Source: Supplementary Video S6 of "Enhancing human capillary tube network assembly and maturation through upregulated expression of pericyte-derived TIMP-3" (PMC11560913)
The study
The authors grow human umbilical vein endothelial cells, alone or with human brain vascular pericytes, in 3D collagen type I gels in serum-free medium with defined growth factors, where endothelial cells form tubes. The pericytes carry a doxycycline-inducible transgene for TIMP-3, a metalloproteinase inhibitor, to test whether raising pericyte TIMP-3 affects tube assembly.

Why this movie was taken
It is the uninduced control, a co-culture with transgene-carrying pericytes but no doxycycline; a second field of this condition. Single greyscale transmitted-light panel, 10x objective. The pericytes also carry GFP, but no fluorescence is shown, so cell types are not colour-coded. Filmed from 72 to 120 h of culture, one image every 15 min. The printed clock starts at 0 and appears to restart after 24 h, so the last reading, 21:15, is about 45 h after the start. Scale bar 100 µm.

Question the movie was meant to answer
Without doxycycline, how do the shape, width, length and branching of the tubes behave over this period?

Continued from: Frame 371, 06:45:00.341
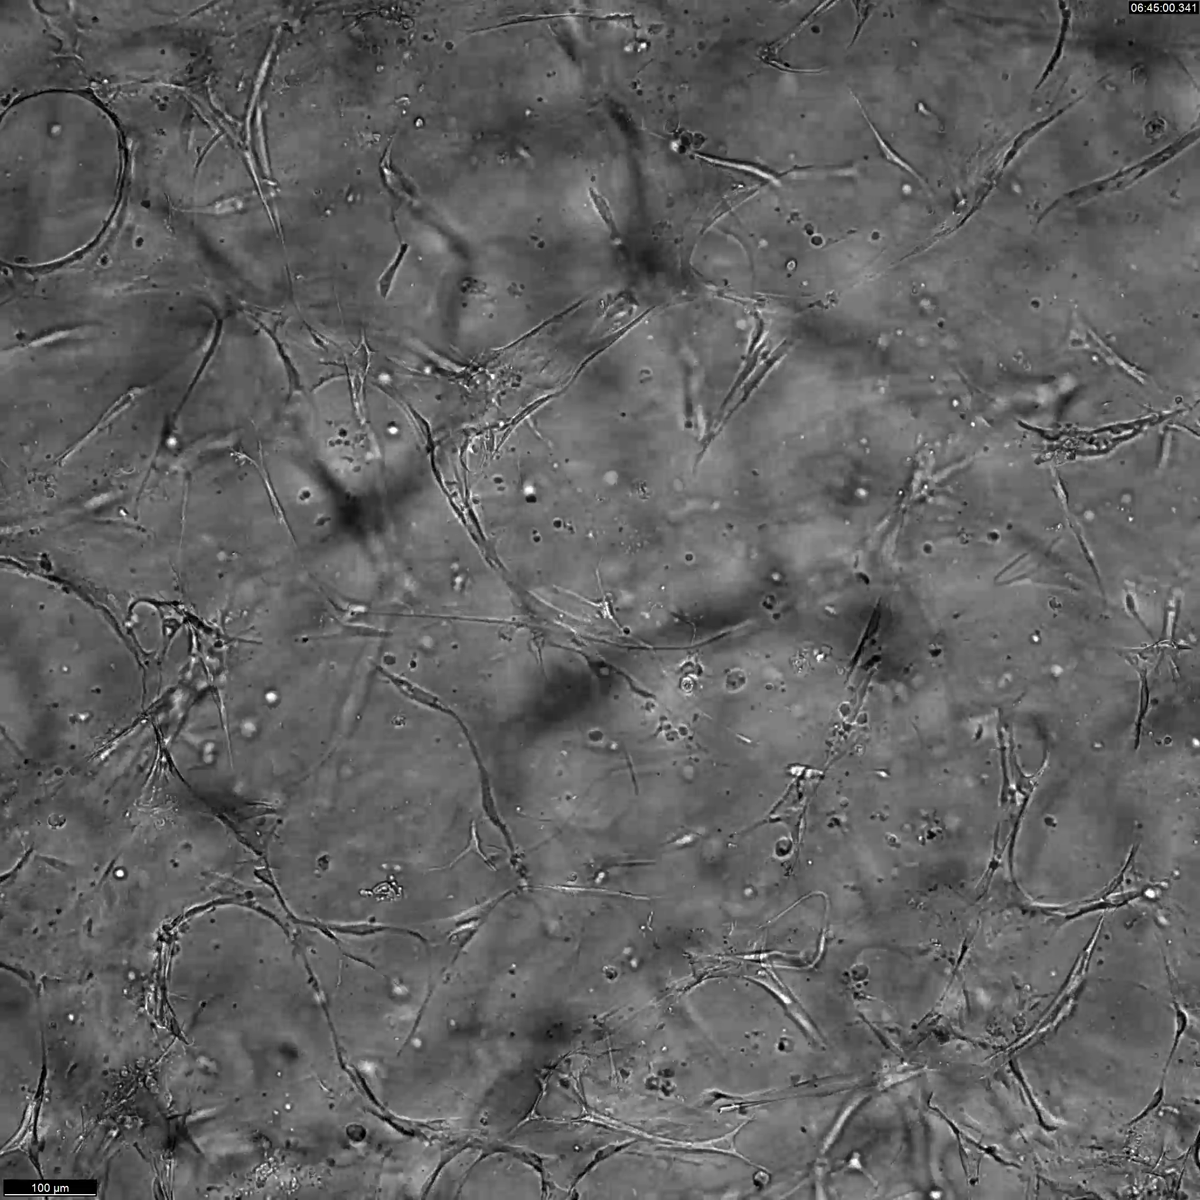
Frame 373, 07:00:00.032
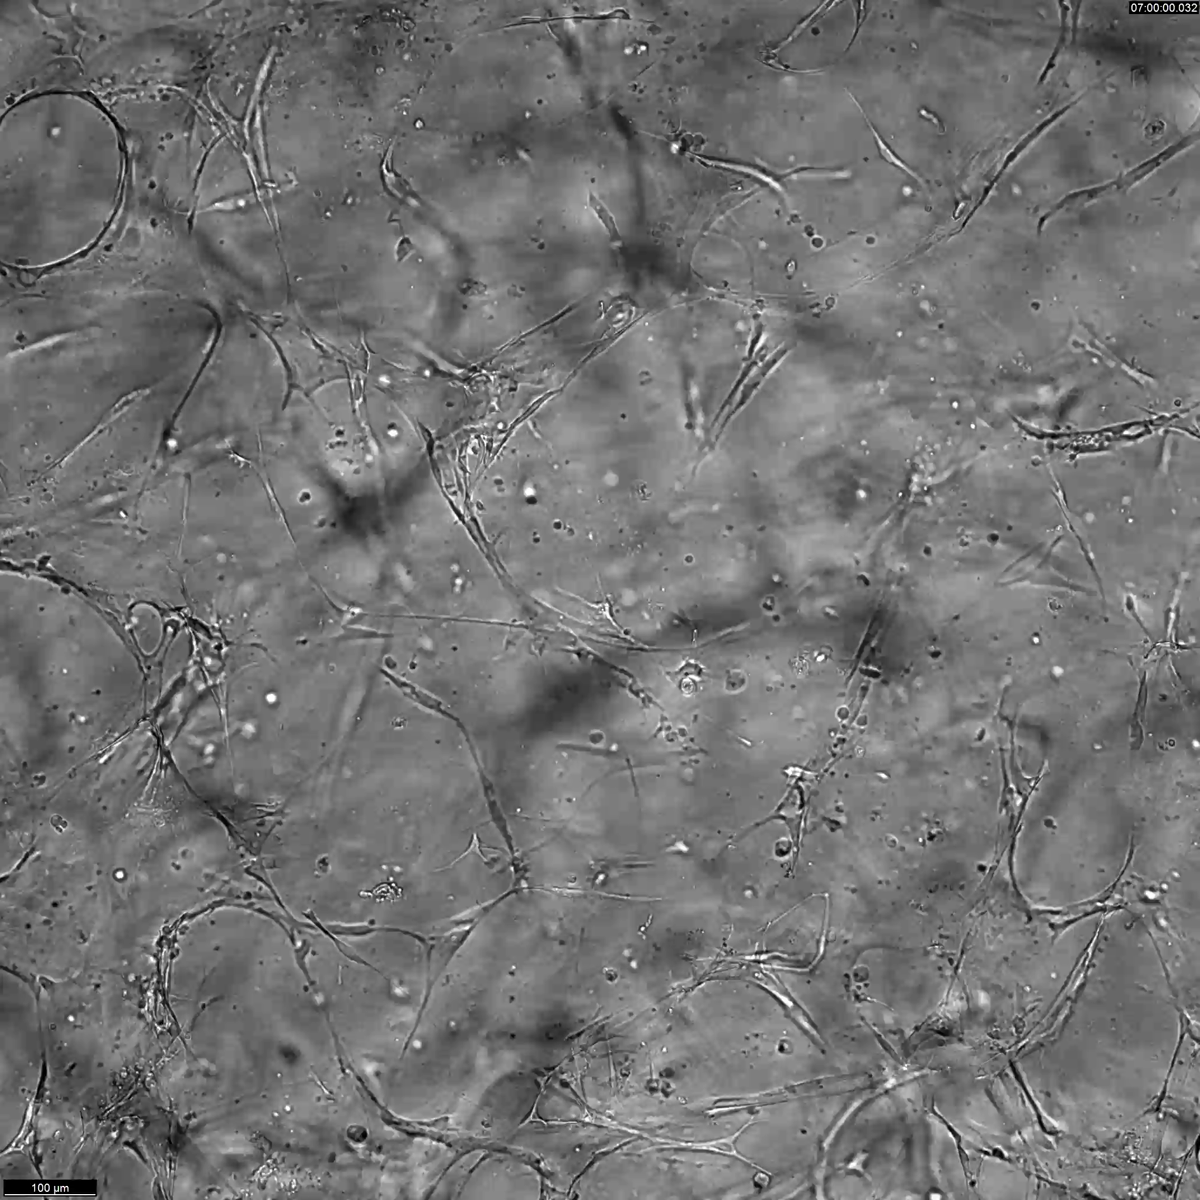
The network carries on swapping links within this quarter-hour, and one earlier loss now looks temporary. At lower left, the limb that I described as losing its attachment to the small junction now forms a clear, continuous route from the long cord to that junction. Its cells probably re-extended along existing contacts, or perhaps along an old matrix tunnel.

Other contacts weaken. In the close-up, the cord reaching the upper end of the diagonal strand thins sharply just above their meeting point, and the paired spindle limbs look less firmly joined to the strand above them. A slight focus change could exaggerate both.

Above the left cluster, a teardrop-shaped cell loses its thin tail and shortens from about 60 to 25 µm, as expected from contraction after its adhesions release, though early rounding is also possible. At right, the side arch's end becomes a smoother, upturned curve. Surviving cords stay slender, with no sign of tube widening.

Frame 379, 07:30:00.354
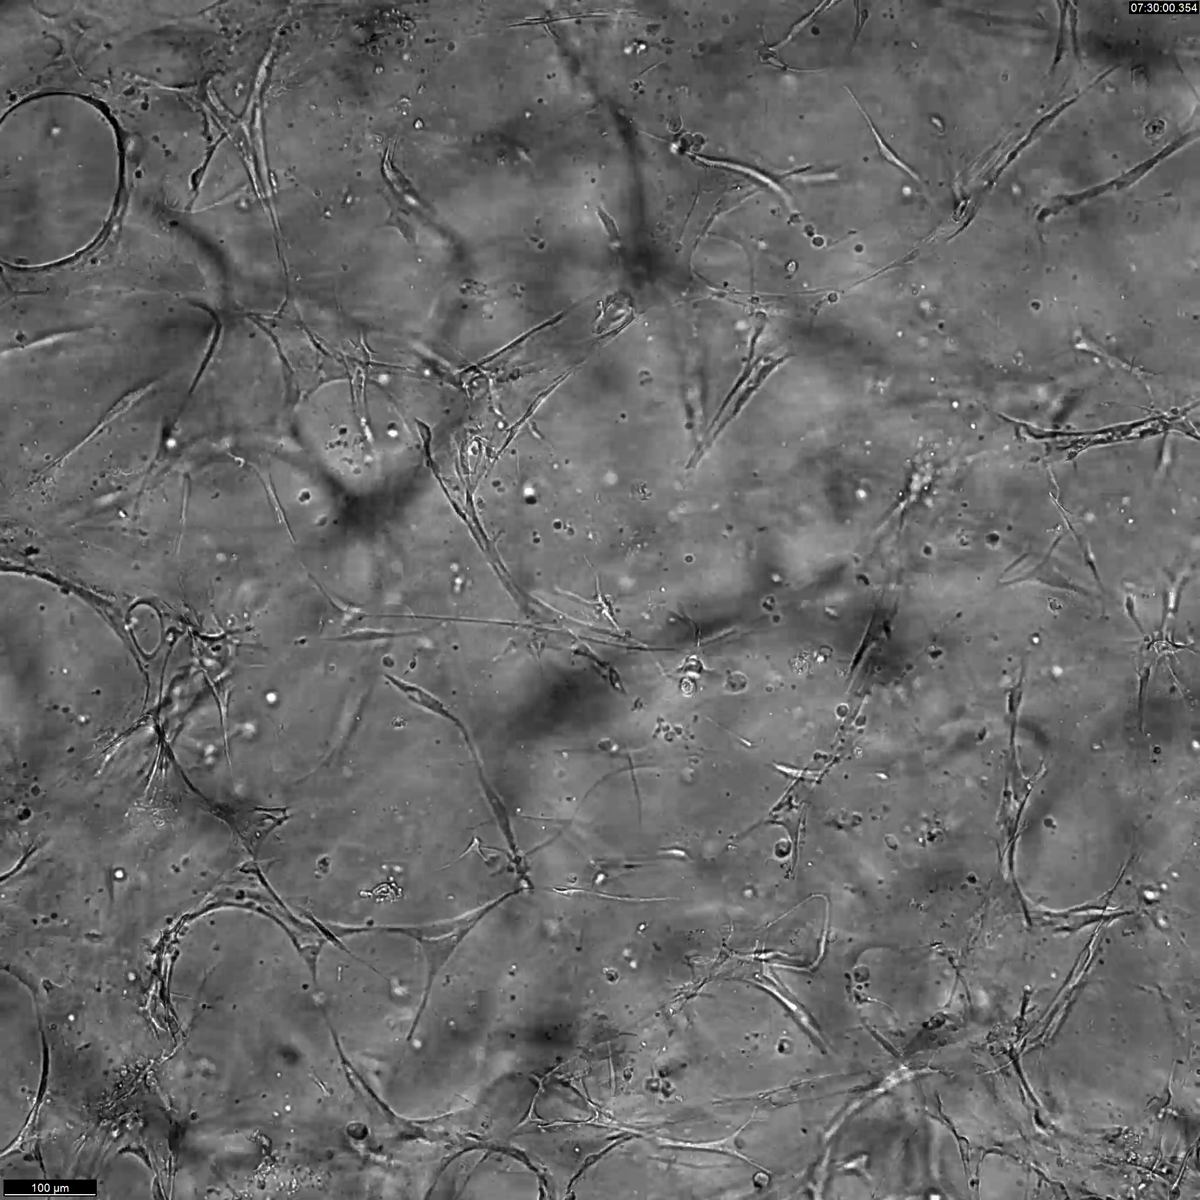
The cells shorten weak side branches while the surviving main cords straighten, so remodelling stays contractile rather than tube-widening. In the close-up, the blind branch near the rounded bodies pulls back about 40 µm, mostly in the last quarter-hour, and ends as a compact spindle. Release of distal adhesions followed by actomyosin contraction would explain that speed.

Similar tension may act below. At the foot of the diagonal strand, a thin side process parts from the junction. The limb just restored at lower left holds and now follows a smoother line to that junction, while the descending long cord thins beneath a small triangular web. A slight focus change may exaggerate that thinning. At right, the side arch's rounded bend sharpens into a corner and its upturned limb fades, so the smooth curve was brief.

The compact crosswise cell on the central cord extends a process again, which argues against it having died. Surviving cords remain slender.

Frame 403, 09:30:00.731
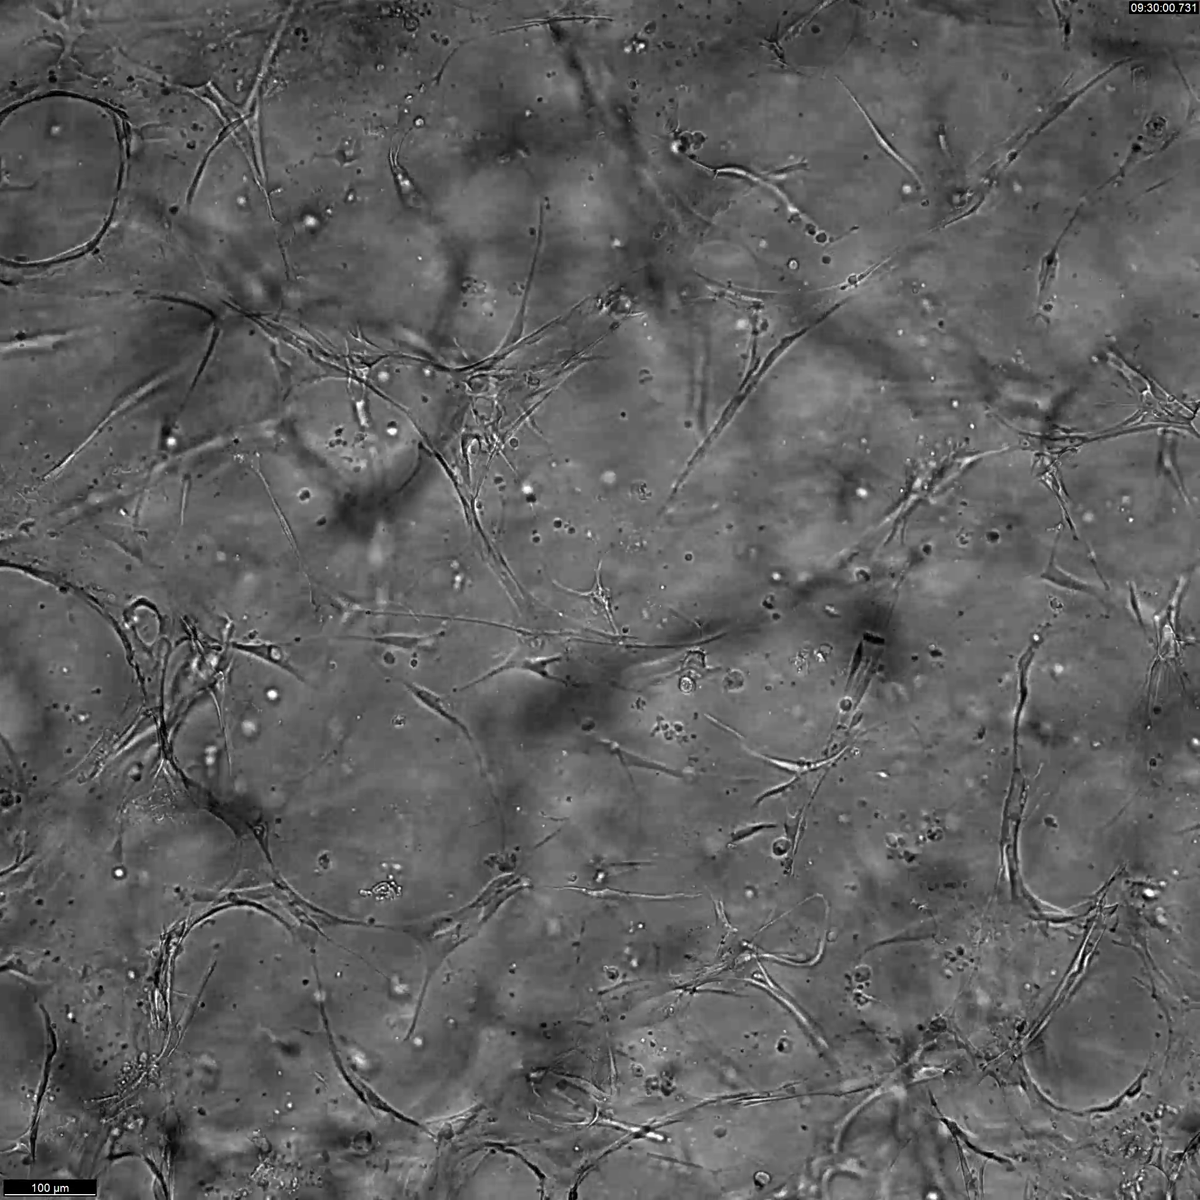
The cells are mostly gaining links in the centre, where two free-ended strands join longer routes within about an hour. In the close-up, the paired spindle limbs extend up to the long strand from the upper-right cluster, making a nearly straight cord whose free lower tip also advances roughly 50 µm. Their weak attachment in my earlier note was therefore temporary. The left diagonal strand's upper end also meets the cord from the left cluster. From the cluster's other side, an upright process emerges and persists, probably a sprouting or migrating cell, although part of it may have entered focus.

Losses continue below. The strand descending to the lower-left junction thins to a fine thread late on and loses its clear attachment. Elsewhere, the ragged cord regains a link to the thick right-hand cord, and a branch near the lower-right network becomes a broad arc.

Protrusion followed by tension on new adhesions probably explains this extend-and-straighten pattern. Joined cords remain slender, and shared lumens are unproven.

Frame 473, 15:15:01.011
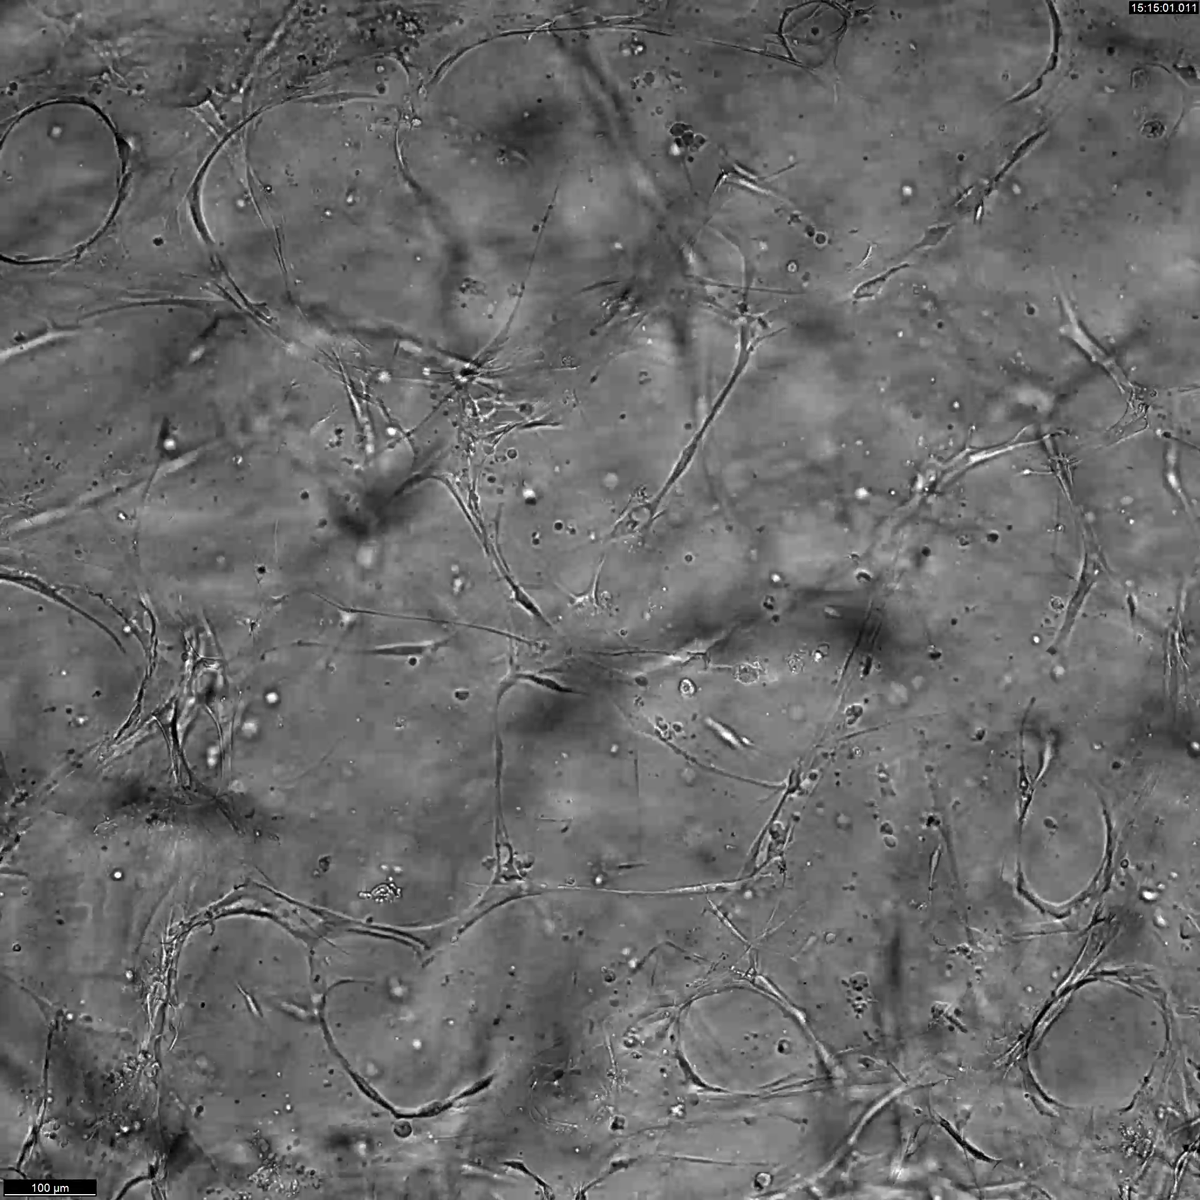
The co-culture closes rings and loops while losing neighbouring links. At lower right, a new strand spans the corner between the broad arc's two limbs, so that between one and two hours into the interval the arc becomes a smooth, unbroken ring about 150 µm across, which then persists. Cells drawn tight between anchored limbs could cut the corner this way. A second loop closes beside it.

In the close-up, the free spindle cell lengthens and, within about two hours, bridges the branched cell above and the lower junction. The bridge thickens, showing paired borders, then slims; a lumen, or cells overlapping before they spread out, could explain this. Later, a limb on the far side links the middle strand to the thin lower cord, closing a large central loop.

Meanwhile, the thick cord between the left cluster and the lower arch draws to a peak and parts, although defocus hides some of the break. The arch's side limb disappears, and at upper right the long cord breaks, leaving a blunt tip.

My shortest-route explanation was too simple: matrix anchorage or old tunnels probably also set these rounded courses. Cords remain generally slender.

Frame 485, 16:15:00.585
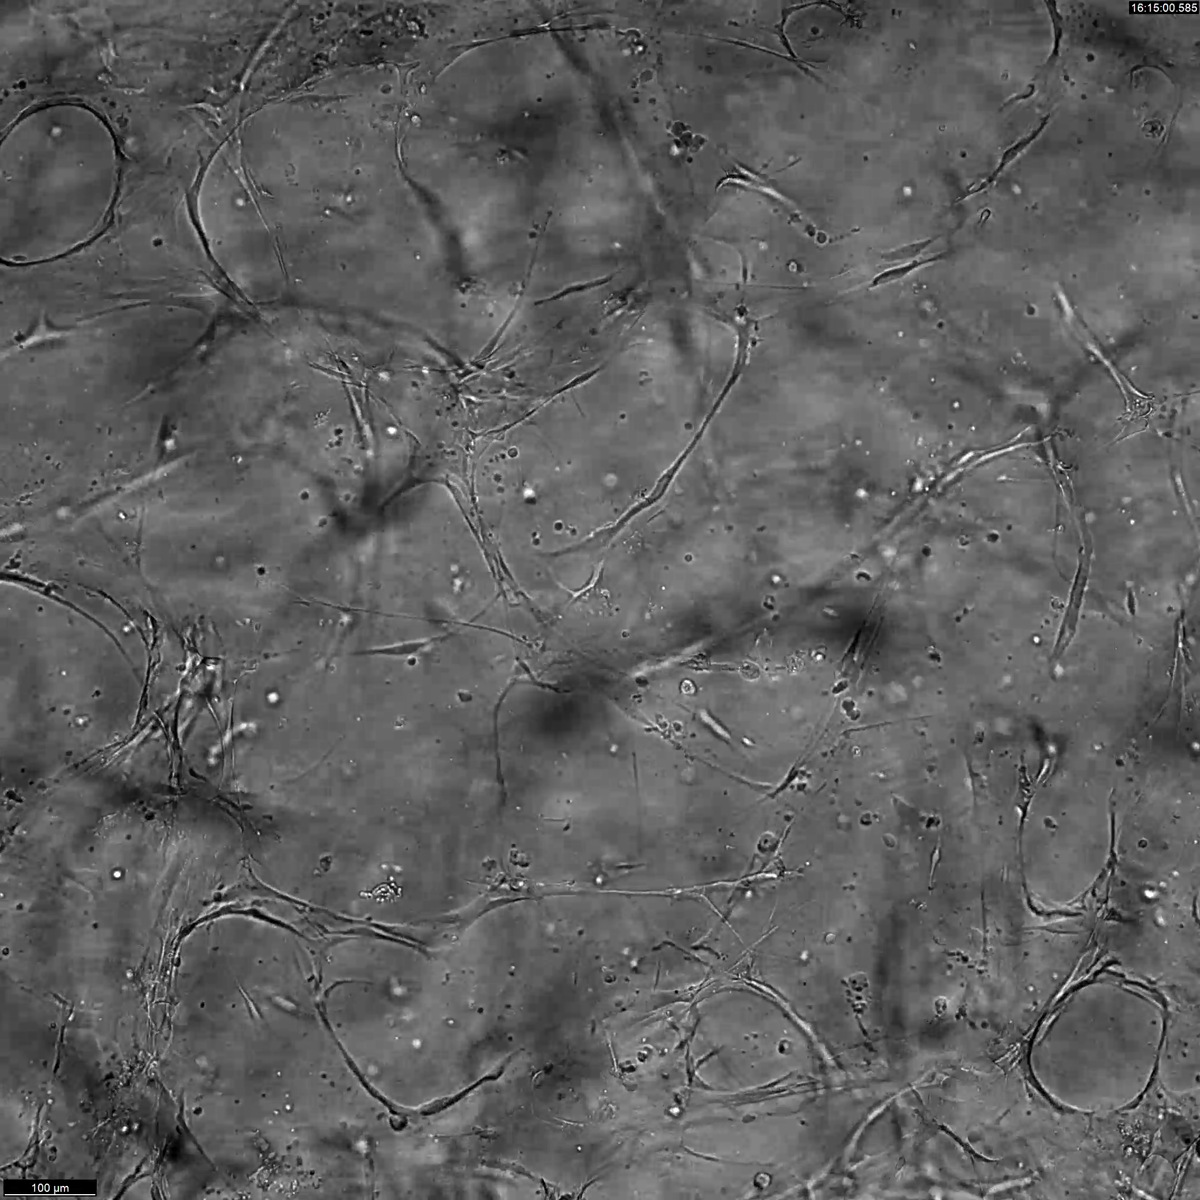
The co-culture opens the large central loop it had just closed, so both of its new links were short-lived. The upright bridge releases its lower junction and withdraws about 70 µm, leaving a tapered end, while the loop's far limb parts from the middle strand and leaves a fragment on the lower cord. Tension across young, weak adhesions probably breaks them, although defocus may hide thin remnants.

Free cells meanwhile extend. In the close-up, the rounded swelling at the diagonal strand's lower end flattens within about half an hour, and a thin tip reaches roughly 80 µm toward the left cord without clearly joining it. That cord's side branch lengthens, mostly in the first quarter-hour, then straightens; part of it may have entered focus. At upper right, the detached blunt-tipped segment becomes a slender spindle, as expected from a migrating cell.

The left cluster regains an apparent route to the lower arch, so that break looks temporary. Smooth rings at the edges persist without clear widening, unlike the fragile bridges.

